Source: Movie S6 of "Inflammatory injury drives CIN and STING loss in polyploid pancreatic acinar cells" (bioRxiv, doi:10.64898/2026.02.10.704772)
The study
Many acinar cells, the enzyme-secreting cells of the pancreas, have two nuclei. The authors use a mouse injury model and organoids grown from untransformed mouse acinar cells to ask what such cells do during tissue regeneration.

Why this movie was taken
It covers the earliest period of organoid culture, starting directly after cell isolation (day 0), to stay as close as possible to the tissue. Small clusters of acinar cells from H2B-mCherry reporter mice were embedded in Matrigel in medium containing EGF and FGF2; no drug treatment is stated. H2B-mCherry (magenta) labels histone H2B, so it shows nuclei and chromatin; cell borders are not labelled. Single panel, maximum intensity projection of a z-stack (live confocal according to the methods, 2 µm steps), one frame every 10 min. The clock is in hours:minutes, 00:00 to 56:20. Scale bar 10 µm. Yellow boxes, where they appear, mark cells chosen by the authors.

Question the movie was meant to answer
How do the arrangement of the cluster and the nuclei and chromatin of its cells, including cells with two nuclei, behave over the first days in culture?

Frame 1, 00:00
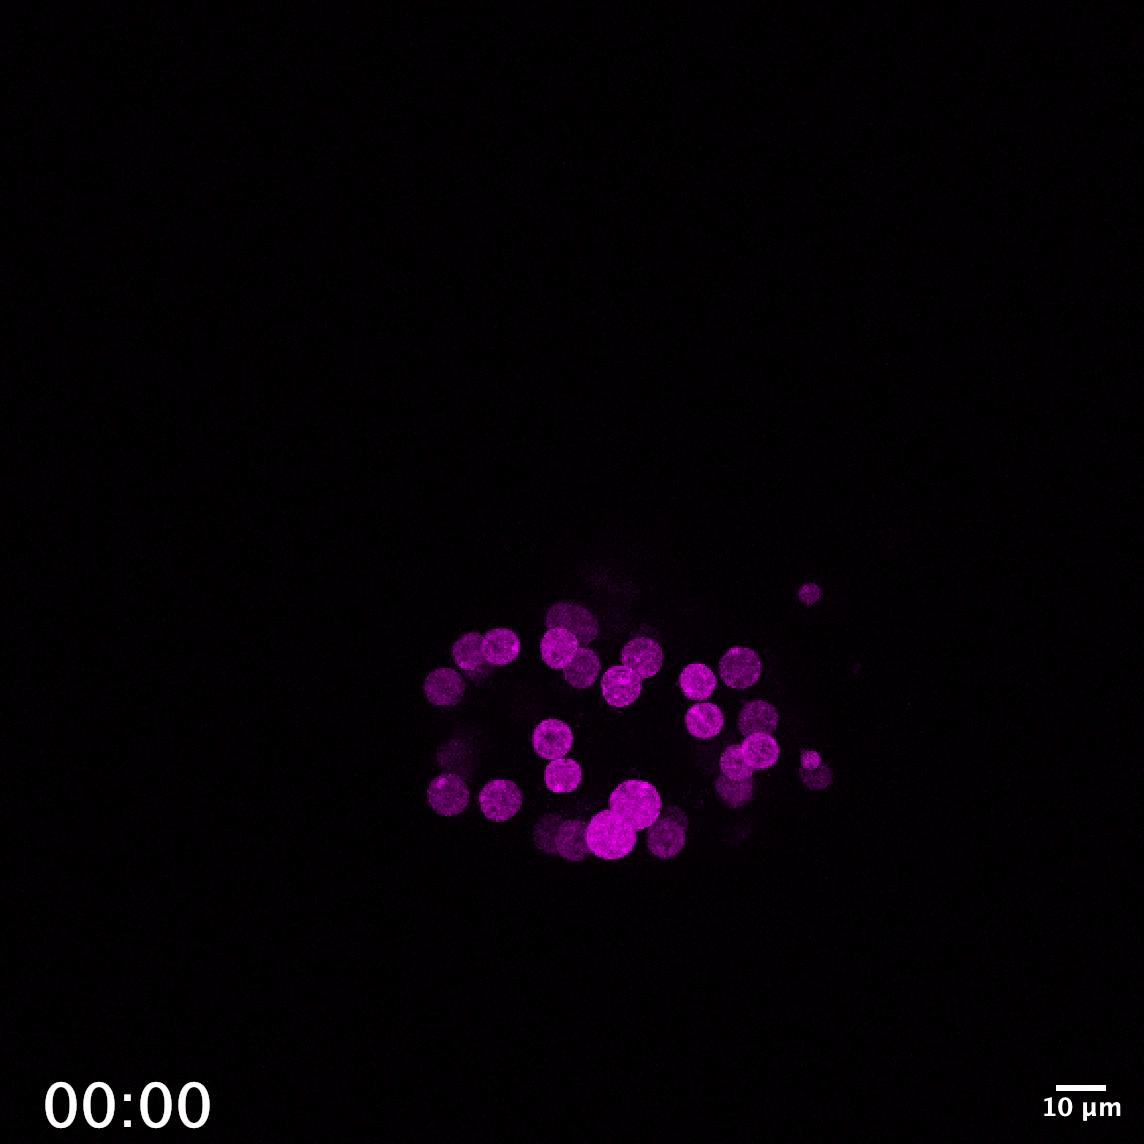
This is a freshly isolated cluster of pancreatic acinar cells. In the gland, these polarised secretory cells sit around a small lumen, with zymogen granules toward the apical side and nuclei toward the base. Many have two nuclei, and adult acinar cells rarely divide. Injury can push them to lose some secretory identity and re-enter the cell cycle. Isolation is itself an injury, and Matrigel with EGF and FGF2 supplies matrix and growth signals, so the movie can show whether mononucleate and binucleate cells reorganise, survive or divide.

At the start the cells look quiescent: H2B-mCherry marks roughly 25 to 30 round, smooth nuclei, mostly about 8 µm wide, with speckled interphase chromatin and no condensed mitotic figures. Many nuclei lie around nucleus-poor interiors, as expected if basal nuclei surround granule-filled apical cytoplasm, so some acinar architecture has probably survived. Several nuclei sit in close pairs of similar size and brightness, which are candidate binucleate cells; without borders, and in a projection, neighbours can mimic them. One touching pair is brighter and about 10 µm wide, roughly twice the typical volume, suggesting higher DNA content, though reporter level could also differ. The few small bodies outside the cluster may be shrunken nuclei of cells damaged during isolation.

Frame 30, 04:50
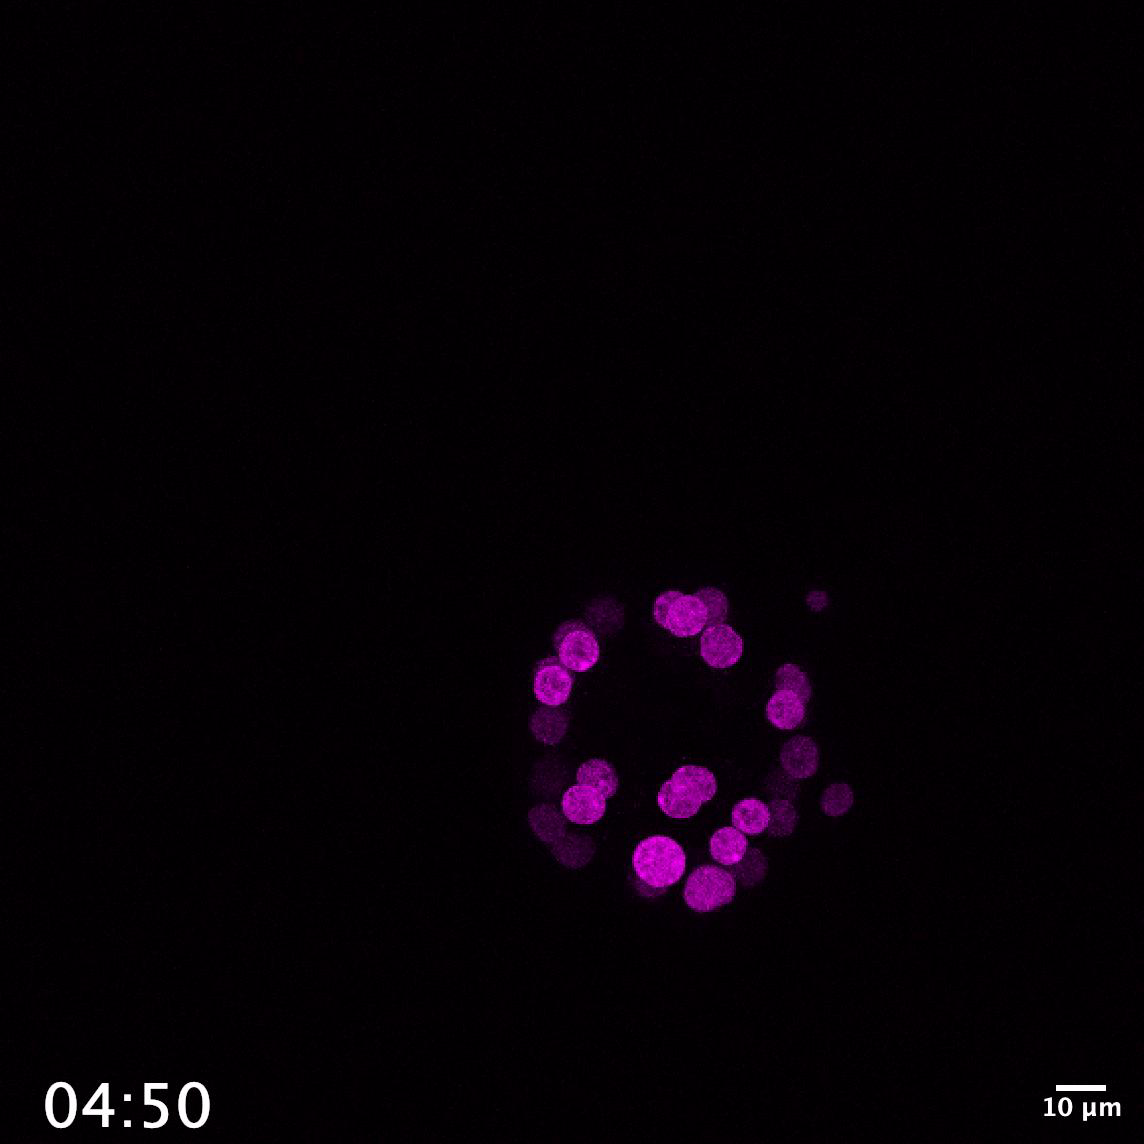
The cluster is rounding up as its cells move collectively. It changes from a flattened ellipse about 70 µm long to a nearly circular ring about 60 µm wide, with its far flank from the detached small nuclei pulling in by roughly 20 µm. A detached nucleus outside barely shifts, so stage drift cannot explain this. Contractile cortices and cell-cell junctions probably pull the cluster together. Nuclei also sweep past one another in an apparently rotational flow, perhaps driven by traction on the Matrigel.

One close pair from the interior travels about 40 µm across to the opposite lower rim, its nuclei staying together, which strengthens the case for one binucleate cell. The large pair stops touching by 04:00 but remains adjacent, so it is still only a candidate. Nuclei now frame one broad nucleus-poor centre; whether it is a lumen or apical cytoplasm, H2B cannot tell. Chromatin stays in interphase, so rearrangement has preceded any visible division.

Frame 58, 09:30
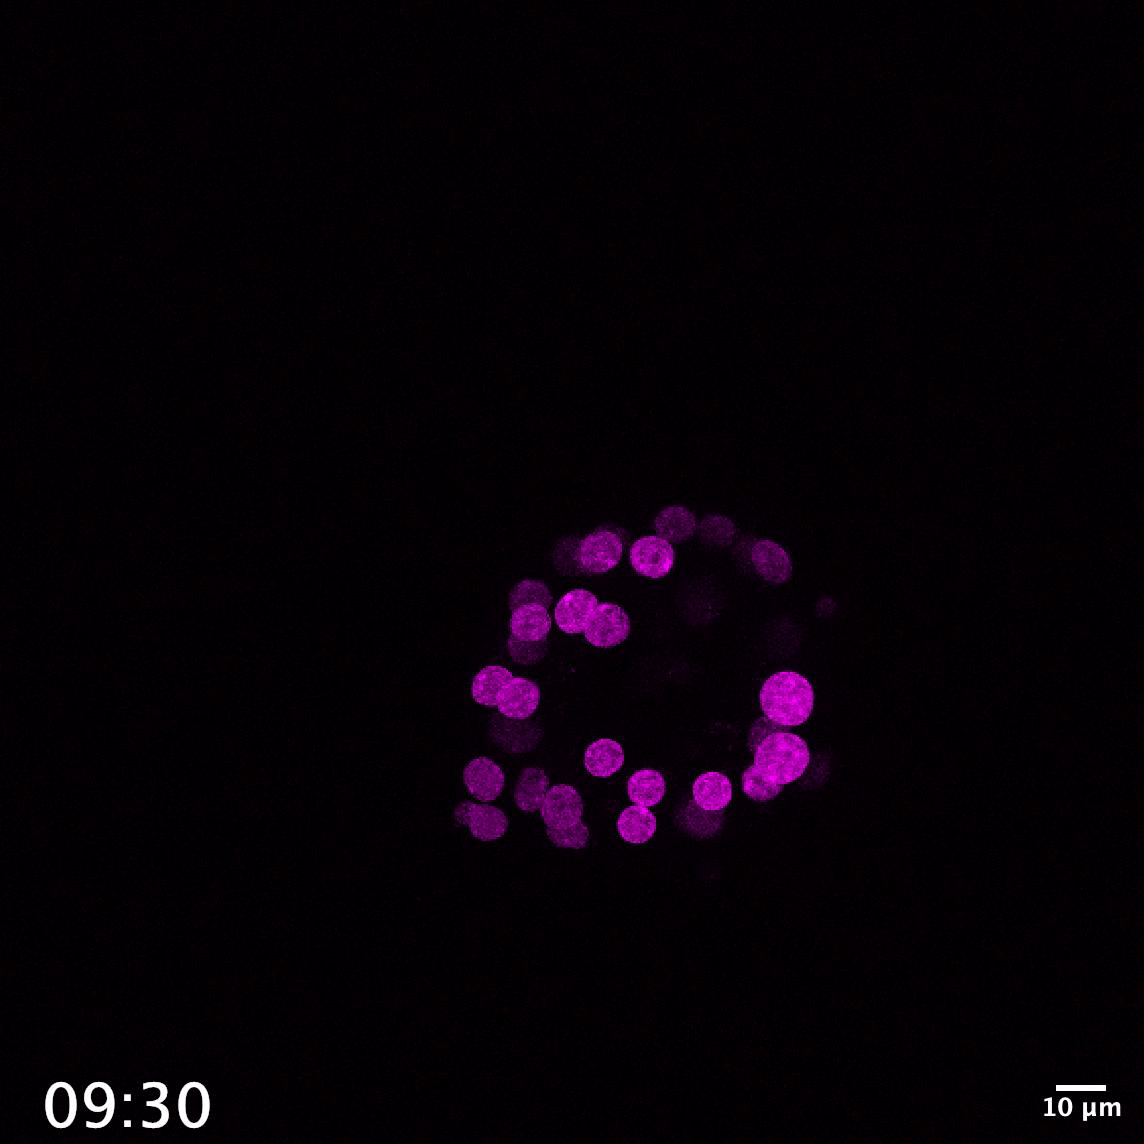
The cluster keeps rolling as a cohesive group, then begins to spread on one flank. Nuclei on both sides of the ring travel in the same direction, away from the former lower rim, while others appear there and those at the far rim dim. Rolling about an axis lying partly in the imaging plane would produce this. The cluster also shifts roughly 13 µm while the small detached nucleus near its upper side stays put, so cells are probably pulling on Matrigel through integrins while junctions hold them together.

The two large nuclei move about 35 µm together, staying in contact or nearly so, which strengthens the case for one binucleate cell, though tightly joined neighbours could also co-travel.

After 08:40 the flank opposite this pair moves outward by some 15 µm within 50 minutes, breaking the circular outline. Cell migration or spreading is likely; lumen swelling alone would not readily explain such a one-sided corner. Chromatin remains in interphase, with no visible division.

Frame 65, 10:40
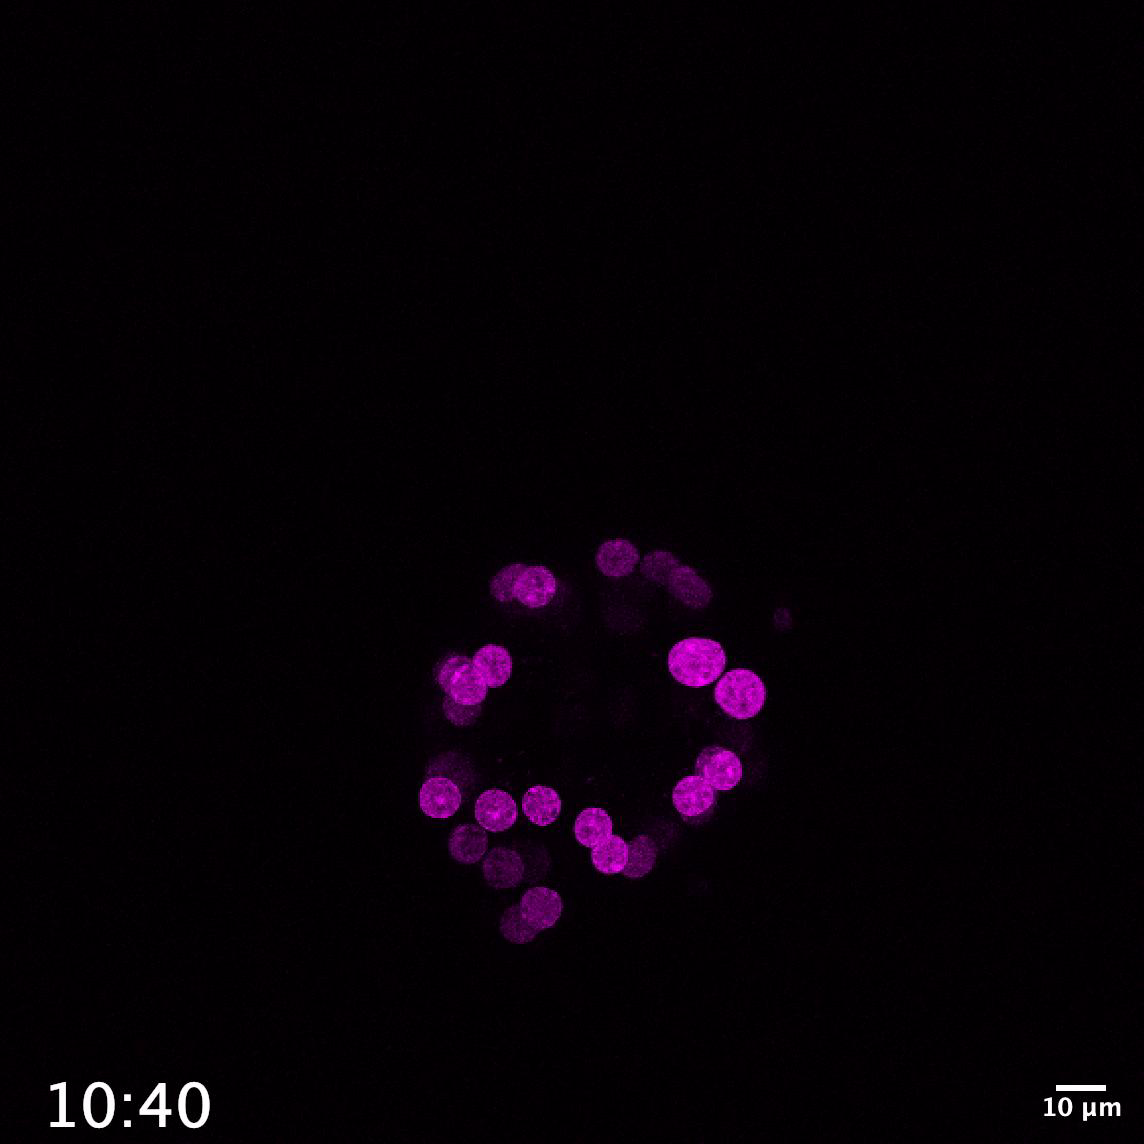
The cluster's motion now looks mainly like coordinated turning in the imaging plane. Relative to the detached small nucleus, nuclei on the large pair's flank move one way and those on the opposite flank the other, many by 10 to 20 µm. Opposed flows fit rotation about an axis closer to the viewing direction than before. Junction-coupled crawling on Matrigel is a probable cause. The detached nucleus itself shifts about 9 µm with the cluster, so the overall displacement could be drift or dragged matrix, not migration.

The corner I read as spreading does not simply advance: its two outer nuclei appear to swing around the lower flank in the direction of rotation, fastest between 10:00 and 10:20, suggesting a mobile surface cell or cell pair.

The large nuclei turn around each other but stay touching, supporting a shared cell. An overlapping pair on the opposite flank instead separates to about 11 µm between centres, weakening its candidacy. Chromatin remains in interphase.

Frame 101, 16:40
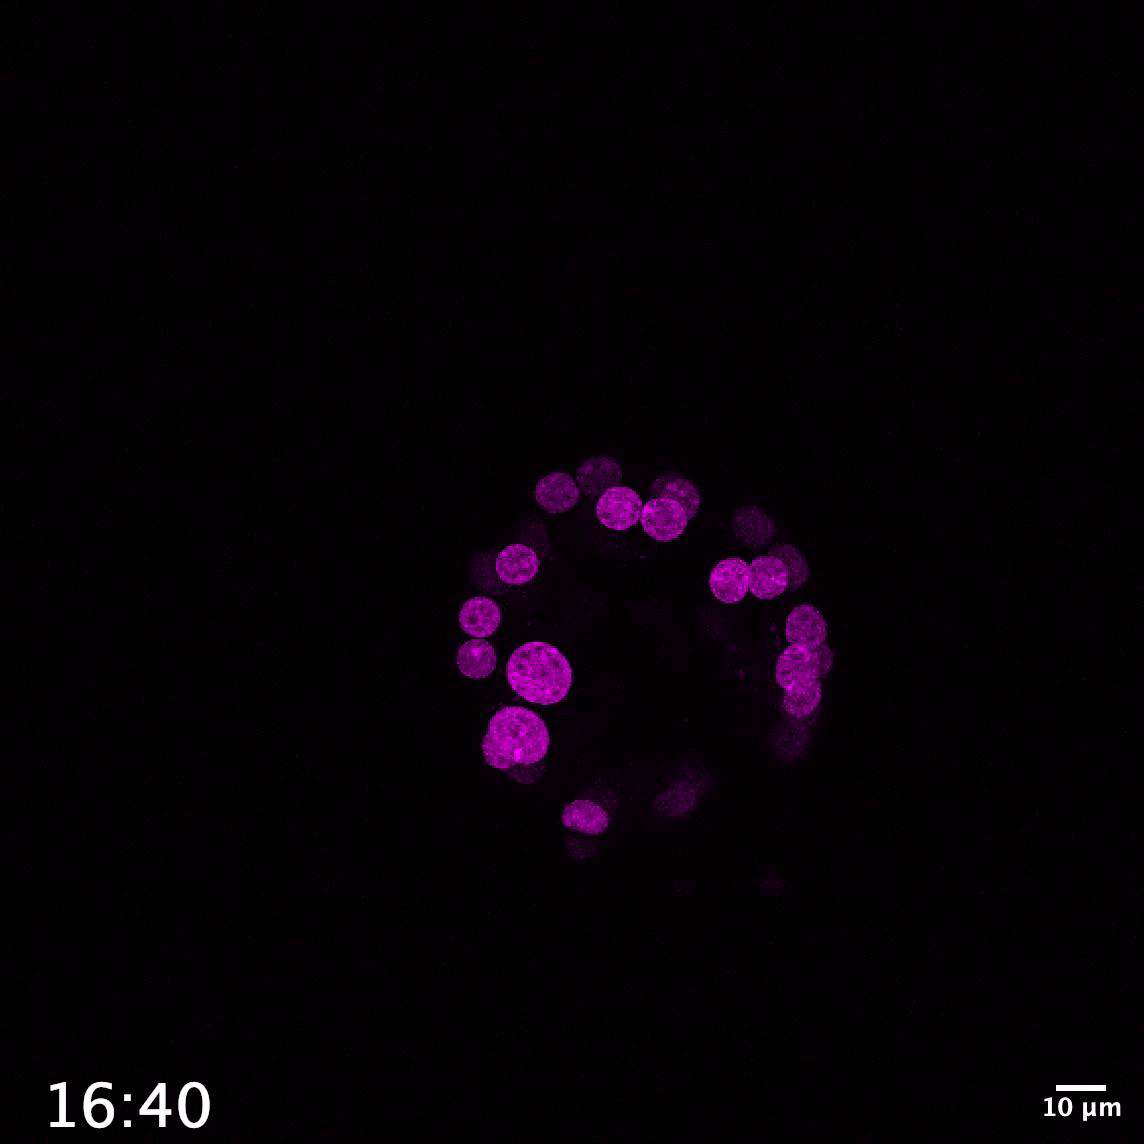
The cluster reverses its turning and then settles into a smooth, cyst-like ring. The large pair had been climbing its flank anticlockwise; after about 11:00 it turns back, and the ring then circulates clockwise by roughly 70-80° until about 16:00. The large nuclei outpace the ring, sweeping from the upper flank down to the opposite side and partly across the projected interior near 13:00, so rolling of the near face contributes. A shared direction around the rim suggests junction-coupled cells changing traction together, although nuclei cannot show this. The protruding nuclei leave view by 12:40 and the outline rounds off; their cells may have been reabsorbed or moved out of the stack. The ring widens from about 69 to 75-80 µm around a larger nucleus-free centre, fitting lumen growth, although flattening could contribute.

The two large nuclei are mostly 12-16 µm apart between centres but part briefly to about 21 µm near 13:10 before closing again. They may move within one cell, or be neighbours. Both look wider, from about 11 to 12-13 µm; growth, DNA replication or flattening could explain this. Chromatin remains mottled interphase. An upper pair overlaps, then separates by 15:40, but it was already two nuclei, so no division is evident.

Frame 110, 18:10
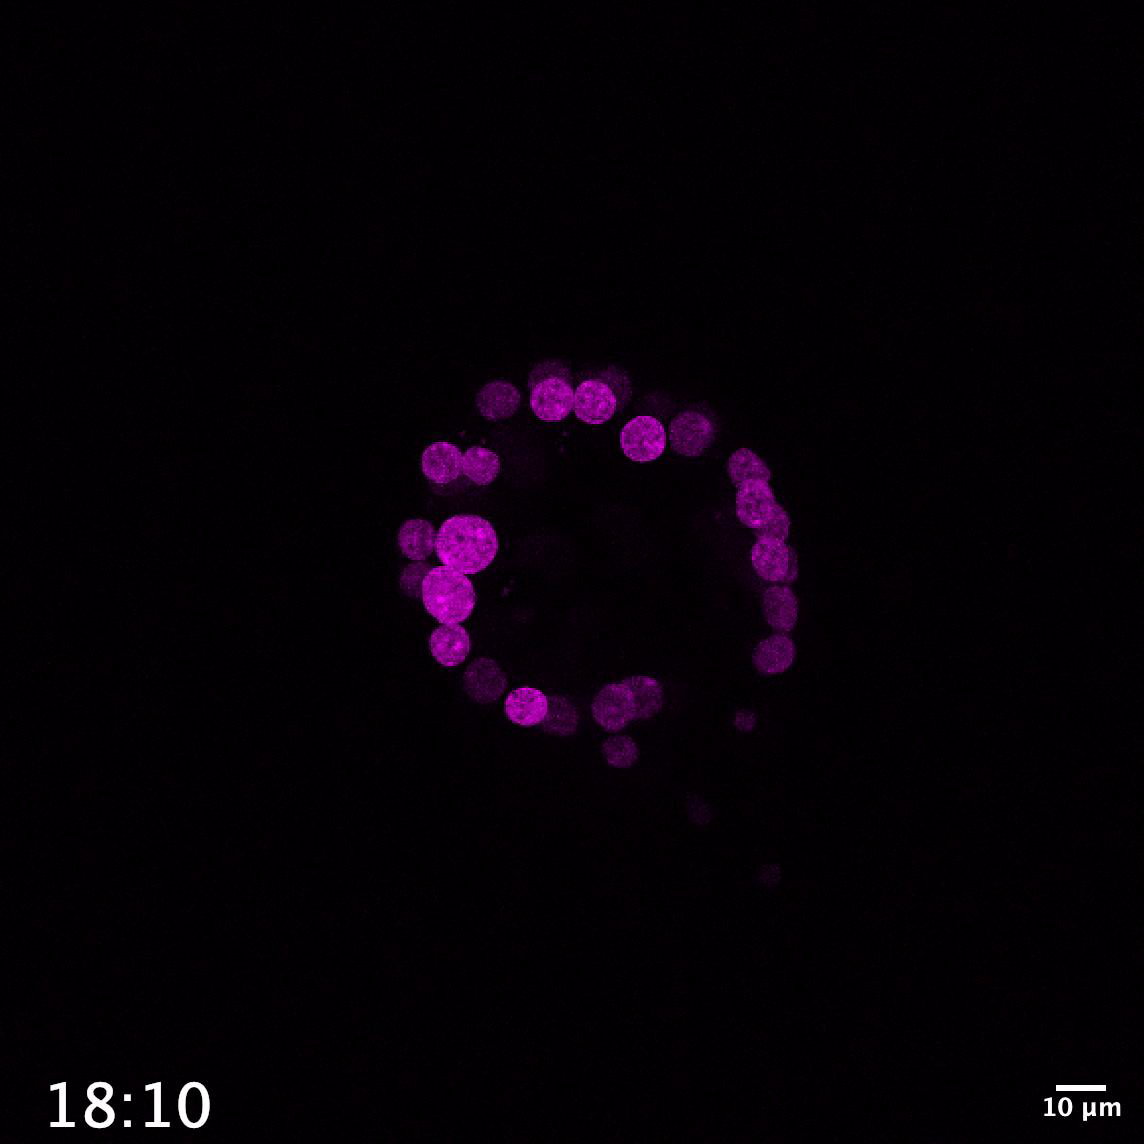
The cluster now travels as a unit while its rotation stalls. The whole ring moves steadily about 22 µm in 90 minutes, yet the faint detached nucleus shifts only about 2 µm, so stage drift is unlikely. Cells may be pulling on Matrigel, although movement through loose gel would look similar. Clockwise circulation has stopped: relative to the ring's centre, several nuclei slip slightly the other way, while the large pair does not follow, so neighbouring cells can still slide past one another.

The large nuclei settle outward into the rim and touch again, about 11 µm between centres, leaving a mostly single-file wall around a clearer, probably luminal, centre. Overall diameter hardly changes, so this is rearrangement more than expansion. The lower large nucleus now measures about 11 µm again, so its earlier enlargement partly reflected flattening or orientation and is weaker evidence for DNA replication. An upper pair also stays together, making it another binucleate candidate. Chromatin remains in interphase.

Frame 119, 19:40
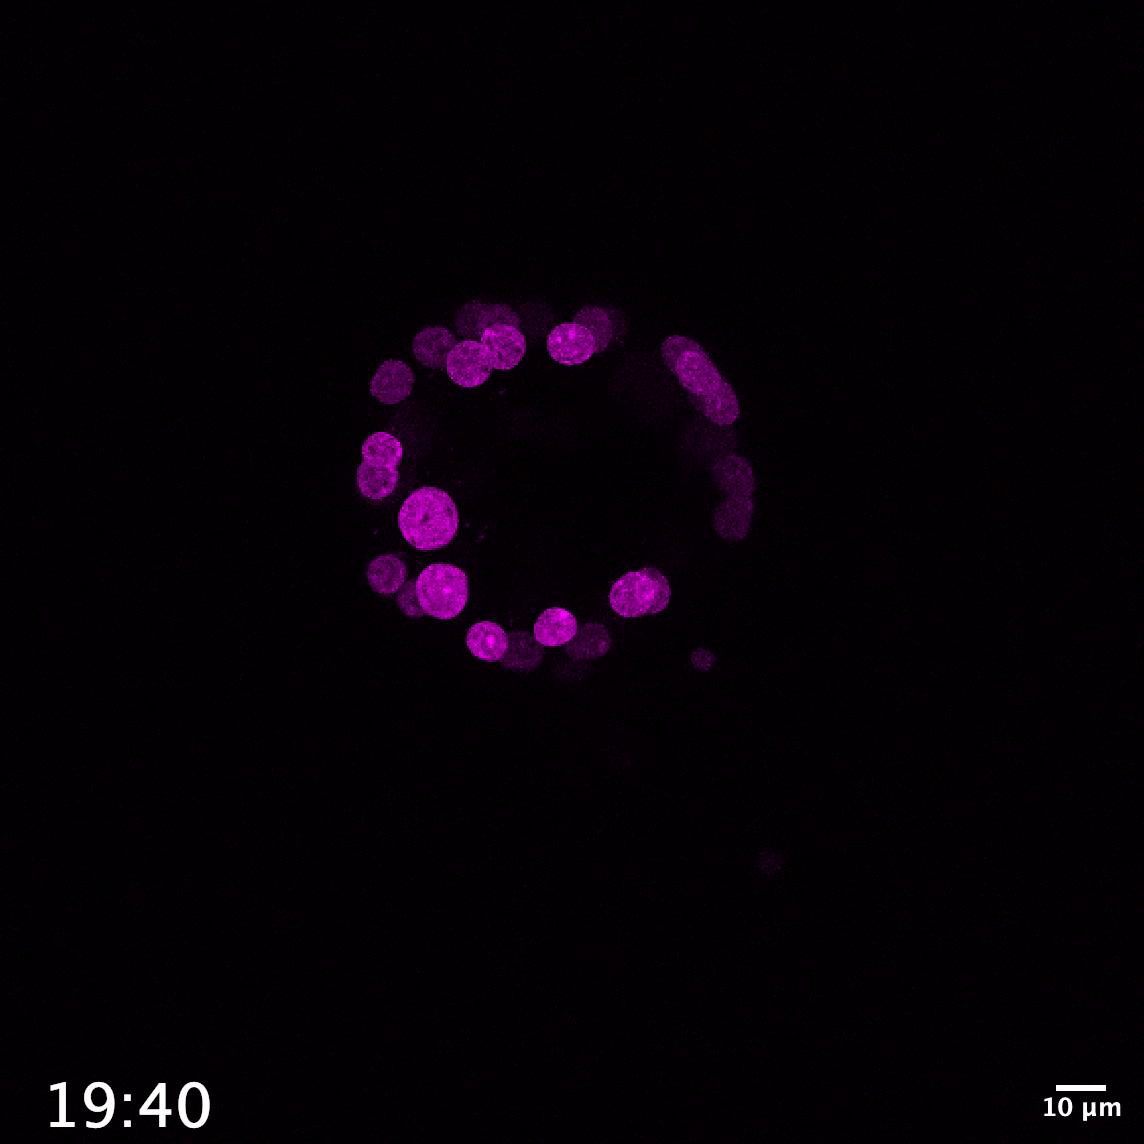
The cluster reverses its rotation while continuing to travel. Relative to the ring's centre, nuclei on the large pair's flank move down, those at the bottom cross toward the opposite flank, and nuclei there move up, so the circulation is now anticlockwise, roughly 15-30° in 90 minutes. The slight backward slip at 18:10 was probably the start of this reversal. A shared direction all around the rim suggests that junction-coupled cells have realigned their traction on Matrigel, though H2B cannot show their polarity.

The ring also shifts about 15 µm, against less than 3 µm for the faint outer nucleus. A small body beside the rim follows it closely, so it is probably attached or dragged with local matrix.

The large nuclei join the reversed flow but separate from about 11 to 15 µm between centres; they may be moving apart within one cell, or be neighbours. The upper-flank pair swings from radial to along the wall without separating, strengthening its candidacy. Diameter stays near 80 µm. Mottled chromatin and dark spots, probably nucleoli, in the upper large nucleus indicate interphase.

